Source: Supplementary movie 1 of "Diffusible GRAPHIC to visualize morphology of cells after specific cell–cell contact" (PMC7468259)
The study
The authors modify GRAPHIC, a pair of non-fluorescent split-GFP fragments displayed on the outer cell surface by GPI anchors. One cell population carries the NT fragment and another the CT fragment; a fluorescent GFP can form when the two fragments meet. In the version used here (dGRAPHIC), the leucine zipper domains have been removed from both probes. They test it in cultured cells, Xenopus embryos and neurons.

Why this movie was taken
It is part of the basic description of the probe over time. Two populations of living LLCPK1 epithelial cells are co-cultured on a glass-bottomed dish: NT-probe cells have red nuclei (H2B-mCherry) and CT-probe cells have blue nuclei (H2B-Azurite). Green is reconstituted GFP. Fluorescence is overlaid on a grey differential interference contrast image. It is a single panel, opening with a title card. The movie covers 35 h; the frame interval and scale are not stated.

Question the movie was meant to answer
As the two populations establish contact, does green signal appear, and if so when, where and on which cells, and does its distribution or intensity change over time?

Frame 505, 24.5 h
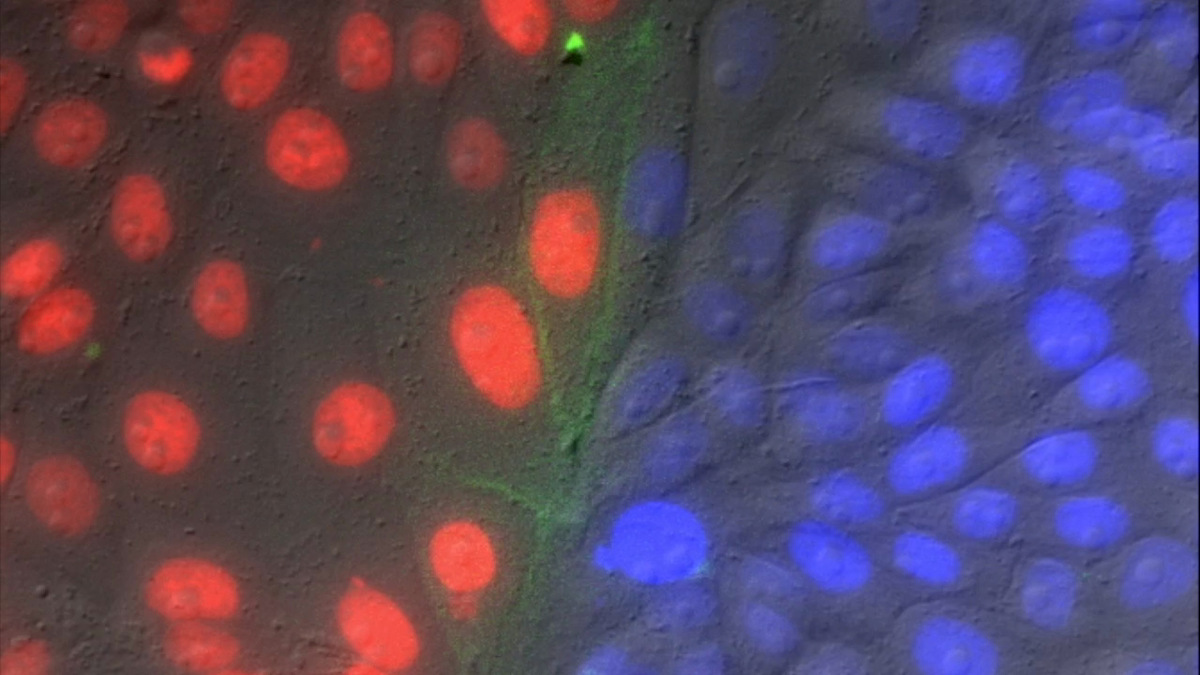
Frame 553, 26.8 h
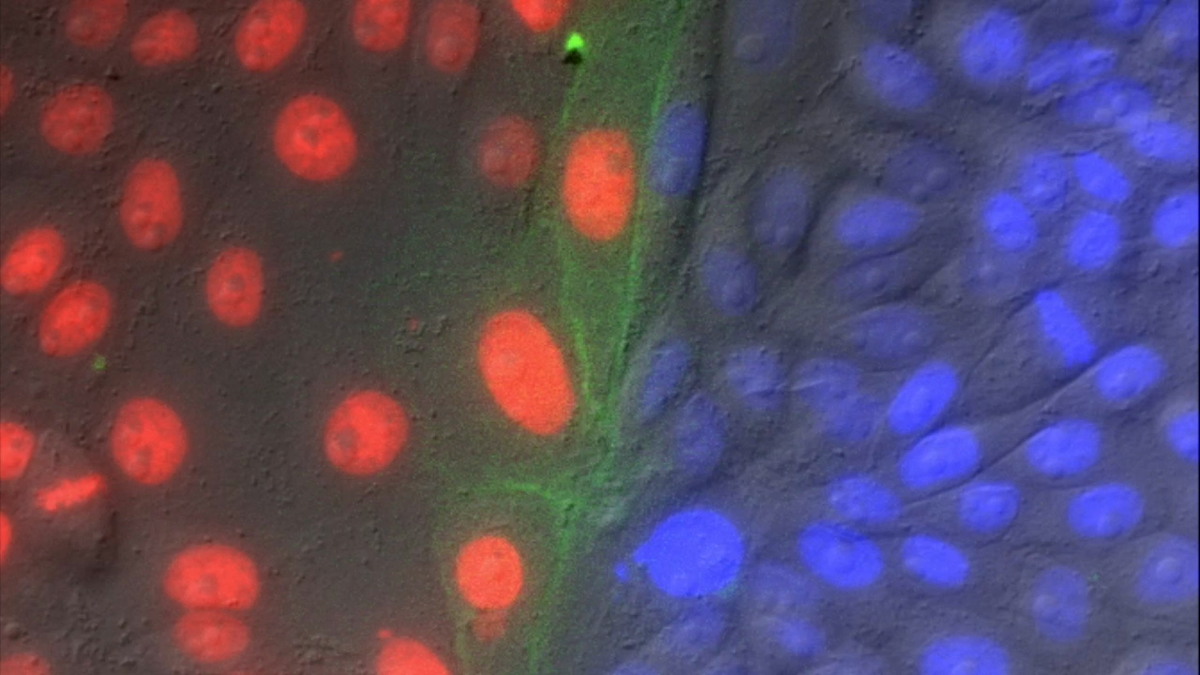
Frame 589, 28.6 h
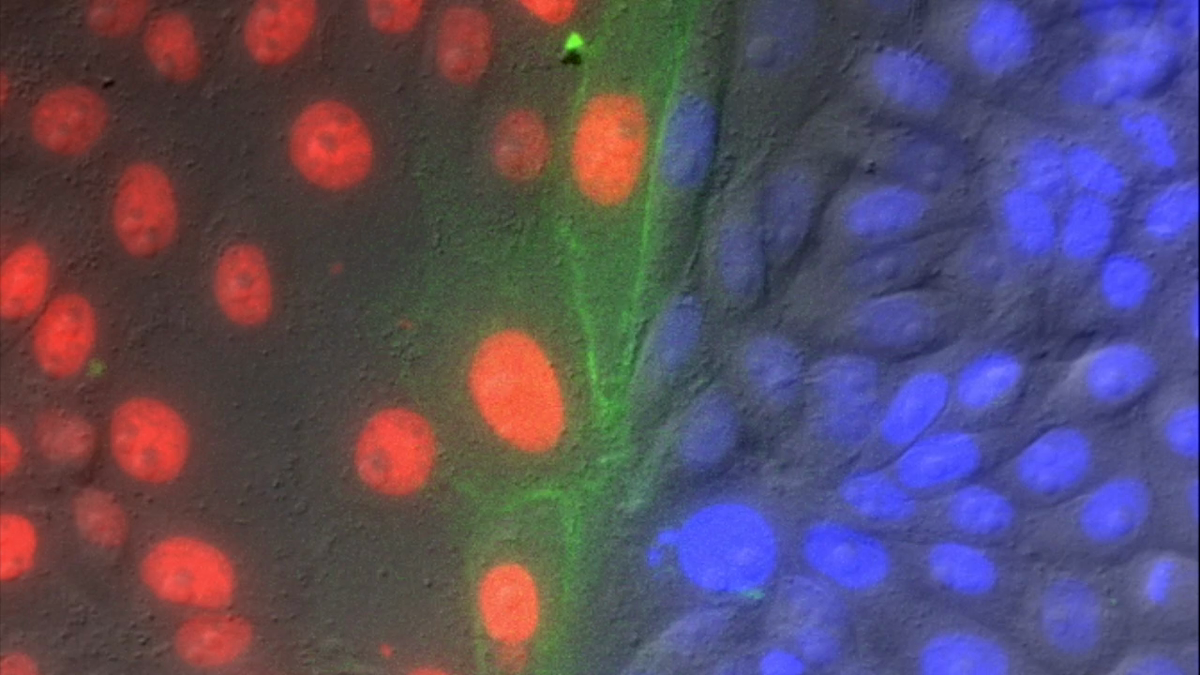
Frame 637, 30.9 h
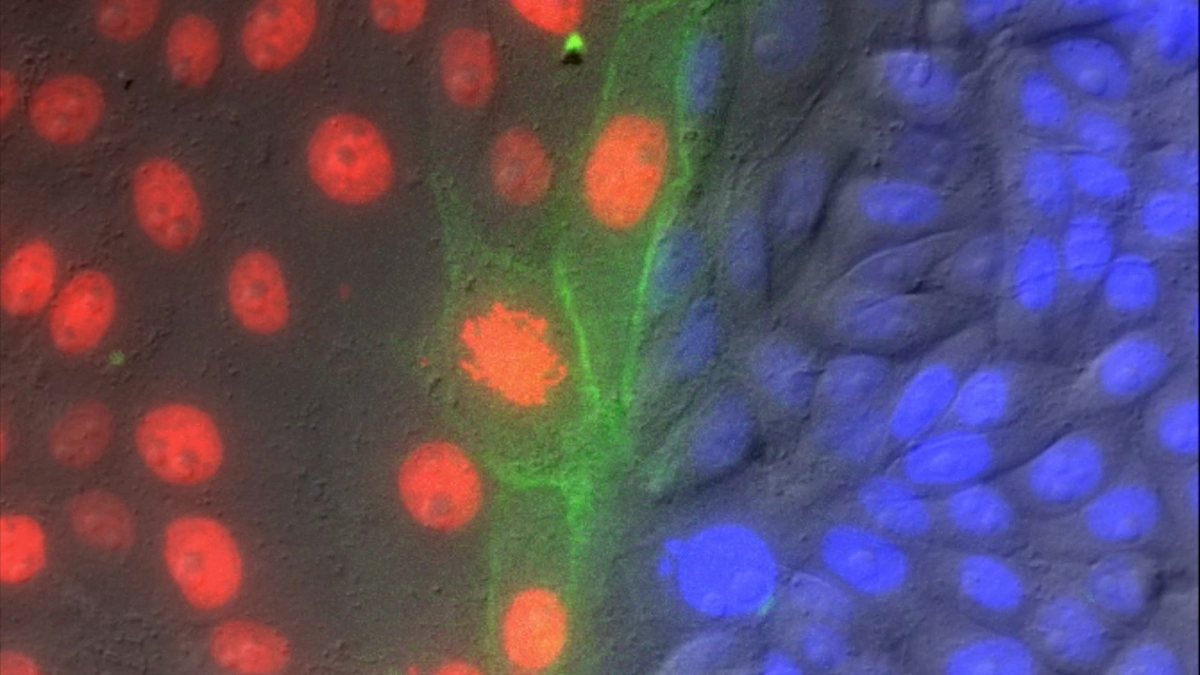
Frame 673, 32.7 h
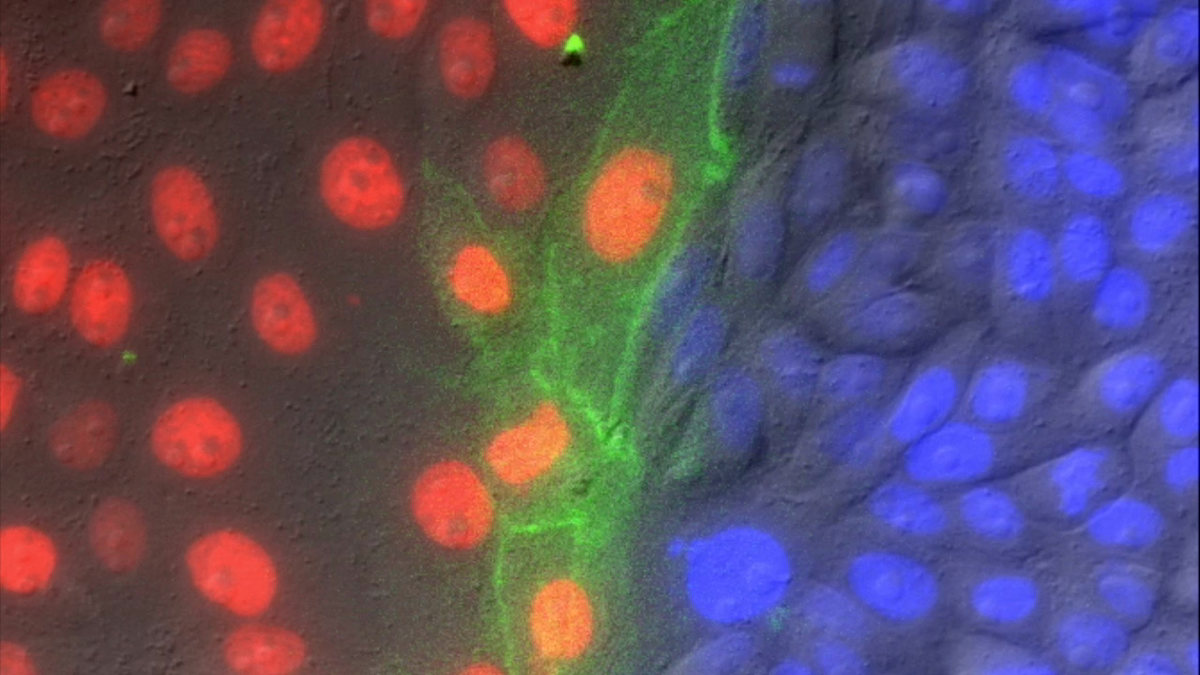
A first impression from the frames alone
The CT front advances, then reverses and is pushed back while NT cells keep coming. Seen: the brightest CT nucleus moves steadily toward the NT side until about 24.5 h, then turns round and gives back a substantial part of that advance by 35 h, while the lowest front NT nucleus keeps moving toward the CT side. The fixed particle argues against stage drift. Ordinary gap closure predicts that two sheets of the same line stall on meeting. Inference: NT cells push or spread more strongly, or rear NT pressure exceeds CT pressure; clonal or probe differences could mimic competition.

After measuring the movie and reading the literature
Sparser cell sheet pushes back a denser one
In one filmed field, after two sheets of the same kidney cell line meet, the denser blue-nucleus sheet reverses near the meeting line while the sparser red-nucleus sheet keeps moving forward for several more hours.

What could not be tested comes first: there is one movie and one field, with no swapped markers, probe-free lines, known sheet widths or force data. The motion is seen; the cause is not tested.

Two groups of one kidney epithelial line, with red (NT) or blue (CT) nuclei, close a gap. The file holds 41 real images after a title card, so the first reader's hours are wrong, but the observation stands. Measured from a particle that is steady during the reversal, the brightest blue nucleus advances 166 px and gives back 89 px, about 33 um (scale from Fig 2D).

The neighbours share it. Near the contact line the blue sheet moves toward red on average before idx 20 and away from it afterwards in 12 of 12 row bands, while the red front moves forward in 12 of 12 until idx 32. Tracks agree: 17 of 17 linked blue nuclei nearest the line moved back, and 27 of 28 red moved forward. Limits matter. The far blue zone stops without reversing. Only 10 of 26 long blue tracks show both a clear advance and a clear return, and some front blue cells turned earlier. Red slows by idx 32-40, and one of four rows of the line did not advance after idx 20.

Why? The red front moves faster than red cells behind and blue cells ahead, so red stretches and blue is squeezed. That favours front-row spreading, but rear red cells also advance, so a rear push is not excluded. Blue is denser throughout, about 1.5-1.7 to 1 at idx 20 and about 2 to 1 at the end; an earlier, larger crowding figure did not survive other settings. Monoclonal origins permit a clonal difference, yet in Fig 1B red looks the crowded side, so local seeding may matter. Blue compaction and chance wandering remain possible.

The paper's passages read discuss GFP only. Fig 2D nonetheless displays the bright nucleus near red at 11 h and back at 35 h. Its panels suggest the movie ends near 20-22 h and that the retreat had stopped by 35 h (inference). Supplementary figures add nothing on motion.

Identical sheets displacing each other, then stopping, is known (PMC9276766); adhesion and Ras also pick winners (PMC12133594; PMC7757824). The only new part is direction: the locally denser sheet loses. Verdict: real, known in kind, a modest lead.

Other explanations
Figures overlap and are not additive.
(1) Stage drift: excluded for the reversal (particle steady; motion depends on x). <2%.
(2) Active CT retraction or compaction with NT filling in: CT looks piled up at 35 h and crowds modestly; against, no gap opens and motion is fastest in NT. About 20%.
(3) Sheet-scale pressure: NT wider or denser outside the field, or rear NT push (the first reader's alternative). Wider sheets win in PMC9276766. Local density is the wrong way round, but outside density and width are unknown, and rear NT cells do move forward. About 25%.
(4) Probe-caused adhesion or force: authors found no significant adhesion effect for GRAPHIC and argue for little force. <5%.
(5) Chance wandering or slow oscillation of the line: symmetric control sheets fluctuate with little net drift and reverse velocity near the line after contact. With n=1, about 20%. For: motion slows by idx 32-40.

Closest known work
Nearest: PMC9276766 (opened). Same: genetically identical epithelial sheets displace each other after collision, and the motion eventually stops; control sheets also reverse near the line. Differs: there the denser or wider sheet wins; here the locally denser sheet loses. What is left as new: only that direction, in one field with unknown sheet widths.
PMC12133594 (opened): collisions won by stronger cell-cell adhesion, at similar density; engineered E-cadherin loss with elimination.
PMC7757824 (opened): models and reviews Ras/normal collisions in which one sheet is pushed back (originals, e.g. Moitrier et al., not opened); heterotypic.
PMC9964186 (abstract only): model where mechanical differences alone give invasion.

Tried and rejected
Withdrawn from the first version: CT crowding of 30 to 51 nuclei. That count used a hand-placed line and one setting; four settings with an automatic line give 22-26 to 28-31, a first detector gave 21 to 24, and blue divisions contribute. NT thinning (20 to 17) is withdrawn too: NT count is 15 to 14-16.
Narrowed: 'rear NT nearly still' holds only at idx 24-28 for x under about 150; over a wider rear zone it moves forward.
'Whole CT sheet reverses': rejected; the far CT zone only stops.
Nearest-neighbour linking fragmented tracks and maximum-brightness search hopped; both replaced. A check tracks can jump between nuclei, so single turnaround times (idx 8-40) do not support a travelling wave. Checks detectors double-marked nuclei. GFP as cause: coincidence in time only.

